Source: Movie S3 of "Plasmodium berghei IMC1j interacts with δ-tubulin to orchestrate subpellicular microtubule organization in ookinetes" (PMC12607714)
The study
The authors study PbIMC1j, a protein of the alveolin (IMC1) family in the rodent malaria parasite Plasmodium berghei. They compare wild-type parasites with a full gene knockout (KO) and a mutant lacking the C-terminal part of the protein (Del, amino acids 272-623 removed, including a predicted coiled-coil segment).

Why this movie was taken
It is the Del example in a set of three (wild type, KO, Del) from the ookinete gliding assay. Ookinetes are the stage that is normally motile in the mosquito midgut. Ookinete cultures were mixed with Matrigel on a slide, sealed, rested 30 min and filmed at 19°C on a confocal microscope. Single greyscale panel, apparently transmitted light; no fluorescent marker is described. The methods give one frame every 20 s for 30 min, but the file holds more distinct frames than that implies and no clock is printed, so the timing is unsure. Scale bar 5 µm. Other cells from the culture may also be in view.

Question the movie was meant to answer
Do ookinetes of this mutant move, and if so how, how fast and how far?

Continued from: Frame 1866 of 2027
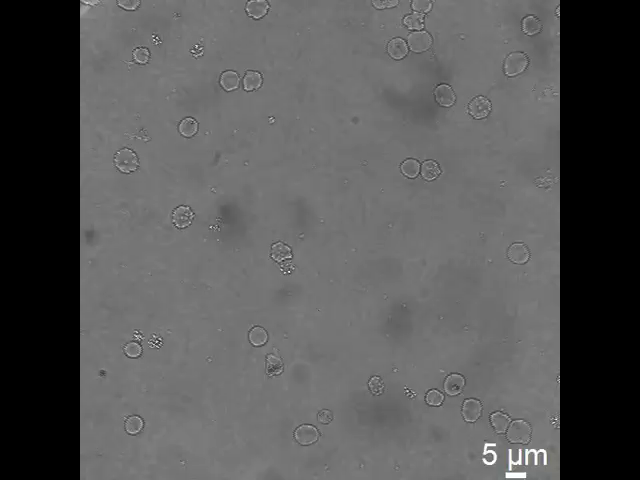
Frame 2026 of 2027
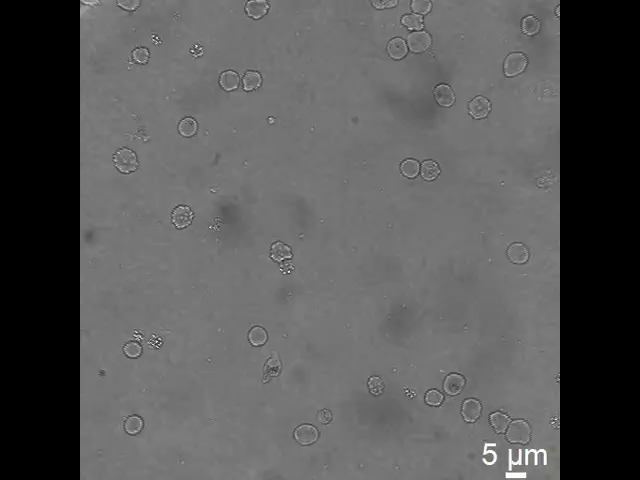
The mutant ookinete begins to end its long pause by pushing out its front rather than by carrying the whole cell forward. After little change early on, a narrow, pale lobe emerges ahead of the pigment from about the middle of the interval and leads by roughly 2 µm. The pigment follows by only about 0.5 µm and the tail barely moves, so the body lengthens from about 7 to 8.5 µm. The lobe persists as neighbouring cells sharpen and soften again, so focus alone is unlikely to create it.

The front is probably gripping and threading into a tight spot in the gel, or straightening from a bend. A softened pellicle would help but is unproven. The lobe points toward the flank where the ookinete passed the round cell, apparently against its last turns, which favours irregular steering over a fixed arc.

This renewed activity argues against the idle or tiring cell I considered. Without the PbIMC1j C-terminus, this ookinete can still glide, but in stop-and-go fashion; whether it is slower than wild type needs the comparison movies.

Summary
The ookinete is the motile zygote that must cross the mosquito midgut wall. From other work, myosin anchored beneath its plasma membrane drives actin and adhesins rearward, pushing the cell forward, while alveolins such as PbIMC1j stiffen its shell. One pigmented ookinete lacking the PbIMC1j C-terminus glides here. With no clock, times are frame numbers only.

It speeds up early and is fastest at about frames 57–113 (about 5 µm per 100 frames). It continues unevenly to about 530 and nearly stalls until about 690. It recovers (690–1100, with a lull at 889–961), nearly stalls again (about 1100–1315), then runs once more (to about 1450). Its longest stall fills most of 1506–1940, and by 2026 a new front lobe has formed, with hardly any travel of the body. About 30 µm of travel comes by frame 1391, but only about 5 µm afterward. Neighbouring cells hardly move, so this is active gliding. Despite local reversals, the track bends about 120° overall in one sense.

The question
The movie answers it partly. This mutant ookinete clearly moves: frames 1, 261, 801, 1391 and 2026 place it progressively farther along, about 29 µm net and 34–36 µm of path. It travels pigmented end first, stop-and-go, with no closed loop. Wild-type helices have a radius near 2 µm and a pitch near 13 µm (PMC4286792), so this broad arc is not that helix; IMC1h knockouts also glide straighter (PMC3402405).

Speed is unsure. If the file spans the stated 30 min, the mean is about 1.2 µm/min including pauses. In the companion movies of nearly equal length, a slender, curved wild-type ookinete that repeatedly flips its curve goes about 46 µm net, on a path about twice as long as here, and a KO ookinete about 11 µm net. The mutant thus falls between them, but one cell each cannot establish a defect. Published wild-type speeds of 5–10 µm/min (PMC4286792) exceed all three, so the time scale or conditions may differ. Motion out of the focal plane would also be missed.

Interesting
1. A notch between a narrow lobe and a broader body appears as the ookinete leaves slow phases (frames 801, 1391–1450 and 2026). At about 729–789 the bump behind it stays within about 0.5 µm while both ends advance more than 1 µm, as if the gel held it. Moving IMC1h knockouts show constrictions, read as lost rigidity (PMC3402405). The shape is fairly certain, the cause is not. Imaging a membrane marker in 3D with gel-embedded beads, in wild type and Del, would test it.

2. The ookinete passes over or under a small bead (about frames 841–1405) that lies in one place throughout the movie. It is not dragged, so it is probably out of reach of moving adhesins or firmly held. A faint streak behind the tail (about frame 1500) is doubtful. Staining trails for CTRP or a surface protein would test for shed material.

3. A cell at the field edge, beyond the reach of this ookinete, lurches inward by about 3 µm (801–865), grows a waist and crenations, and is pressed against a stationary round cell by about 1740. Another round cell follows it in. A red cell squeezed by something outside the view fits best; a motile parasite cannot be excluded. Confidence is low; a wider field and a parasite-specific fluorescent marker would identify it.

